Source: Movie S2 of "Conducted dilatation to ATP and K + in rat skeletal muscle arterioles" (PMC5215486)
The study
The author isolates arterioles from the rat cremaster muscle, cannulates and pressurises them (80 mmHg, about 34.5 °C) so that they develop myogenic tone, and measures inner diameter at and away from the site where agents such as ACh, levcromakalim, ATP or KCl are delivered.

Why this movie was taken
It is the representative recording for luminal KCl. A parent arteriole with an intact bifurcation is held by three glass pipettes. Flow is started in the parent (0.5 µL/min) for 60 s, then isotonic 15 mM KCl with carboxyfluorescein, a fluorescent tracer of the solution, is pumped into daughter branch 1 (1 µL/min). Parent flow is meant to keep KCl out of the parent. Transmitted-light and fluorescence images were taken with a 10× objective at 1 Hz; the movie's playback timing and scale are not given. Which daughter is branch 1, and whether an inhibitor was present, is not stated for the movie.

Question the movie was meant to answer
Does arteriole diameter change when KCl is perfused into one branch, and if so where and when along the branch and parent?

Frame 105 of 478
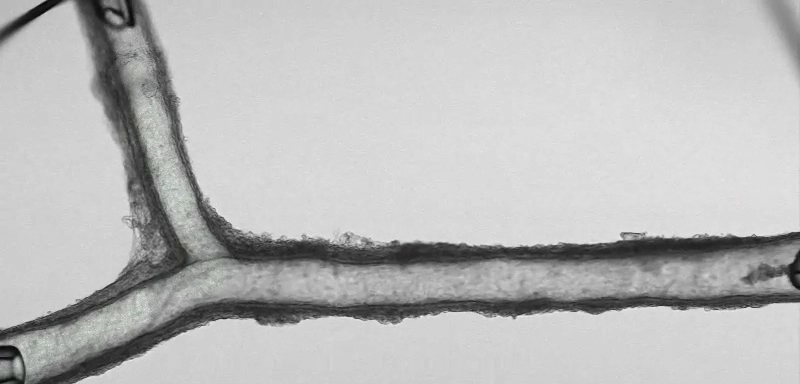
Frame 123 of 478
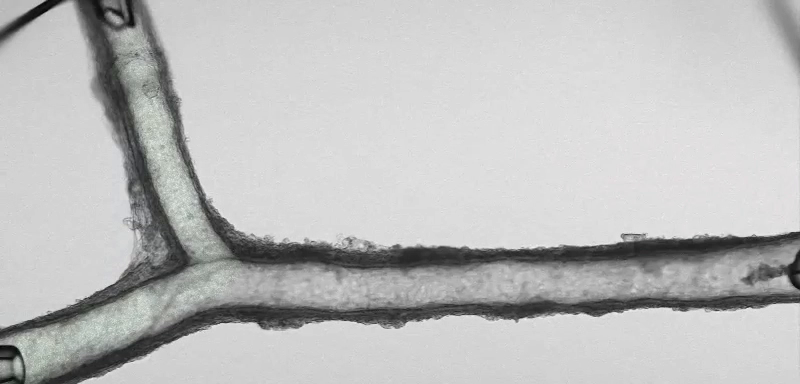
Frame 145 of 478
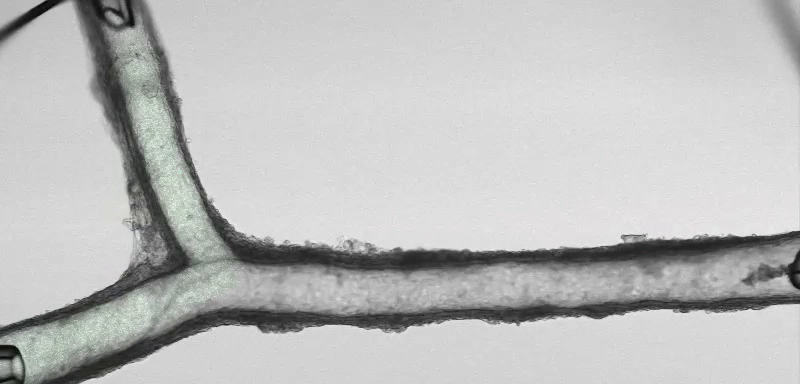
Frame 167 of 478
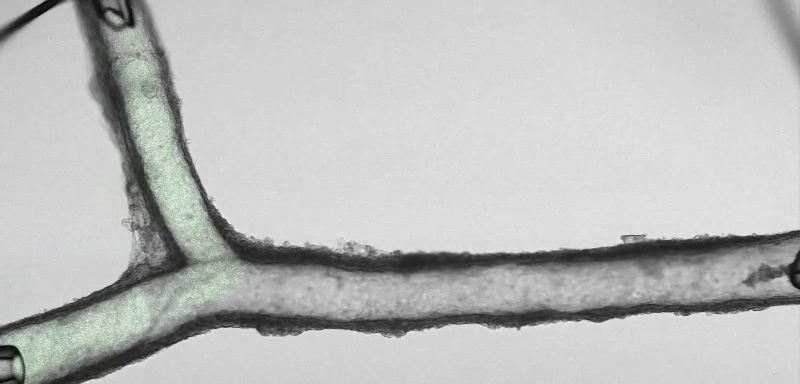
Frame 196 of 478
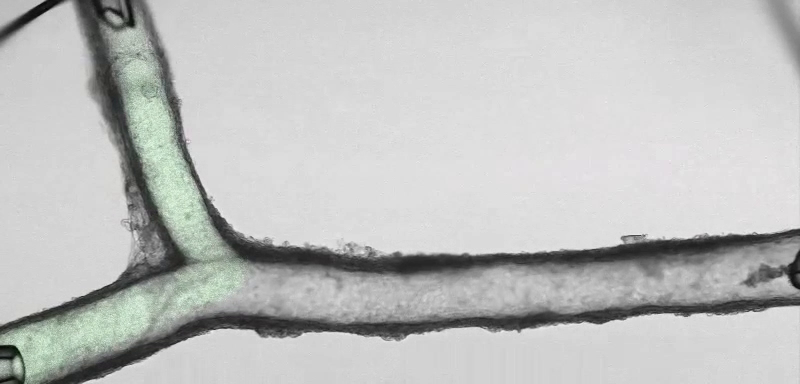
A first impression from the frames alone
The parent dilates late but loses its dilation in step with branch 1. Seen: branch 1 widens quickly from about frame 99 and is about 17% wider by frame 105, while the parent is only displaced and widens clearly from about frame 120. On the way back, all arms begin narrowing together near frame 287 and steepen together after washout near frames 393-400. Established: electrotonic spread along coupled endothelium is fast compared with muscle relaxation, so simple passive conduction predicts little delay in either direction. Inference: the onset delay may reflect a threshold. Early hyperpolarisation could be absorbed by the large, still depolarised parent until enough KIR current builds up, after which a shared electrical state collapses as one. A common pressure or shear change could also explain the matched offset. The lag cannot be given in seconds without the playback timing.

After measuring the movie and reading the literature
Parent arteriole widens late, narrows with its branch
In one recording of a small muscle artery, slowly pumping potassium into one branch widened that branch about 25 seconds before the parent vessel, yet the two narrowed at nearly the same time; the paper's own graph shows this, and whether a threshold causes it is untested.

The observation stands in one vessel; its electrical explanation could not be tested. No membrane potential, barium, K+ step or second luminal-KCl movie is available.

I followed the inner walls of all three arms, so the vessel's sideways shift is removed. Branch 1, which receives the KCl, starts to widen at frames 95-98 at 5 of 5 sites. The parent starts at 110-116 near the junction (2 of 2) and 122-125 further along (3 of 3). While branch 1 gains its first 13%, the further parent gains 0.6%. On recovery no lag remains: half-recovery is at 390-399 in branch 1 and 377-394 at 5 of 5 parent sites, a slight parent lead. At branch 1 = +30%, the parent is +3% going up and +11% coming down. Scaled to the end level, this loop nearly closes at low dilatation but stays open at half and three quarters. The figure's time axis makes a frame about a second.

The first reader missed the steps: all 5 parent sites jump at about 126, 160 and 196, each jump larger than pre-drug drift. Branch 1 shares the first two but the third clearly in only 1 of 5 sites. Near-synchrony shows that slow travel along the parent is not the cause of the lag.

Is there a threshold? Early on, branch 1 reaches 38% of its peak while the parent is at 3%, which favours one. But over the whole rise the parent follows the dye almost in proportion, and the fitted threshold, at 10% of final dye, improves only modestly on a straight line. Branch 1, by contrast, saturates early. A sensitive branch and a graded parent would therefore give much of the lag without a threshold; the steps and the loop are what this rival leaves unexplained. I put the threshold at about 40% and the graded rival at 30%. Direct K+ at the parent mouth, pump strokes and bending remain possible contributors. Flow alone did nothing in the paper's control. The matched offset says little, because the fall is slow and begins long before branch-1 dye clears.

The source paper plots this recording in Fig. 7b, with lag, steps and shared decline visible, and its Discussion already offers a threshold for conduction out of the daughter branch, argued from amplitude. Regenerative KIR switching is published. What is left is an unremarked asymmetry and stepwise rise in one vessel, with an unproved cause.

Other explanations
1) No real threshold: branch 1 is sensitive and saturates early while the parent follows the K+ ramp in a graded way (about 30%). FOR: against dye, branch 1 half-saturates at about 0.25 of final, the parent at about 0.65, and the parent is near linear in dye over the rise (e.g. dye 0.59, parent 0.55; 0.82, 0.88). AGAINST: steps, and hysteresis at mid and high levels; dye on the fall no longer reports K+ reliably, so the falling limb cannot test it.
2) K+ reaching the first parent cells sets the parent onset (about 12%). FOR: the dye front moves from x=225 to 239 between frames 105 and 112, near the 110-116 onset of the parent mouth. AGAINST: no dye at x=300-500 although the parent widens to x=600; the front stands at 239-241 from 112 to 150 while the first step occurs.
3) Passive pressure or pump strokes, mainly for the steps (about 10%). FOR: spacing of about 35 frames, and branch 2 shares all three. AGAINST: branch 1's first +13% leaves the parent flat; third step +10.6% in the parent but +1.4% in branch 1. Pump and pressure records are not available.
4) Mechanical release or bending (about 5%). FOR: lateral jumps accompany the steps. AGAINST: the shift from frame 99 occurs without widening.
5) Shear dilatation (about 3%). AGAINST: flow-only diameters flat for 180 s (Fig. 5); a summary, not this vessel.

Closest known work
Nearest: PMC5215486 (opened, source). Same recording plotted, same threshold idea applied to amplitude. Left over: the unremarked onset/offset asymmetry and parent steps in one vessel.
PMC4418701 (opened in passages): KIR gives arteriolar cells two stable potentials with regenerative shifts past a threshold, proposed for conducted dilatation; guinea-pig arterioles, no branch-parent timing.
PMC12162255 (opened in passages): argues for regenerative conducted dilatation to ACh in mouse cremaster in vivo; no K+ ramp.
PMC6221078 (opened, timing words found no match; abstract opening only read): sustained conduction in a two-compartment mesenteric artery.
PMC5906692 (not opened; abstract opening only): triple-cannulated mouse mesenteric arteries; timing unchecked.

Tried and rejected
Spliced or missing frames as the cause of the steps: dye runs smoothly and Fig. 7b shows them in seconds. Stage drift: pipettes still. Edge-level choice for the main parent: lag survives. Site x=700: debris. A single delay or low-pass filter of branch 1: the rise preferred 20-30 frames, the fall none; best joint fit leaves about 5% rms. Scaling the fall to the pre-drug base exaggerates the hysteresis because the parent ends 6% below base, so end level was used for timing. A sharp parent threshold against dye: only weakly preferred over a straight line, and I lowered the threshold reading from 60% to 40%. An isotonic fit of parent to dye on the rise (0.33% rms) is uninformative because both rise steadily. Nine literature searches gave no paper on this asymmetry.

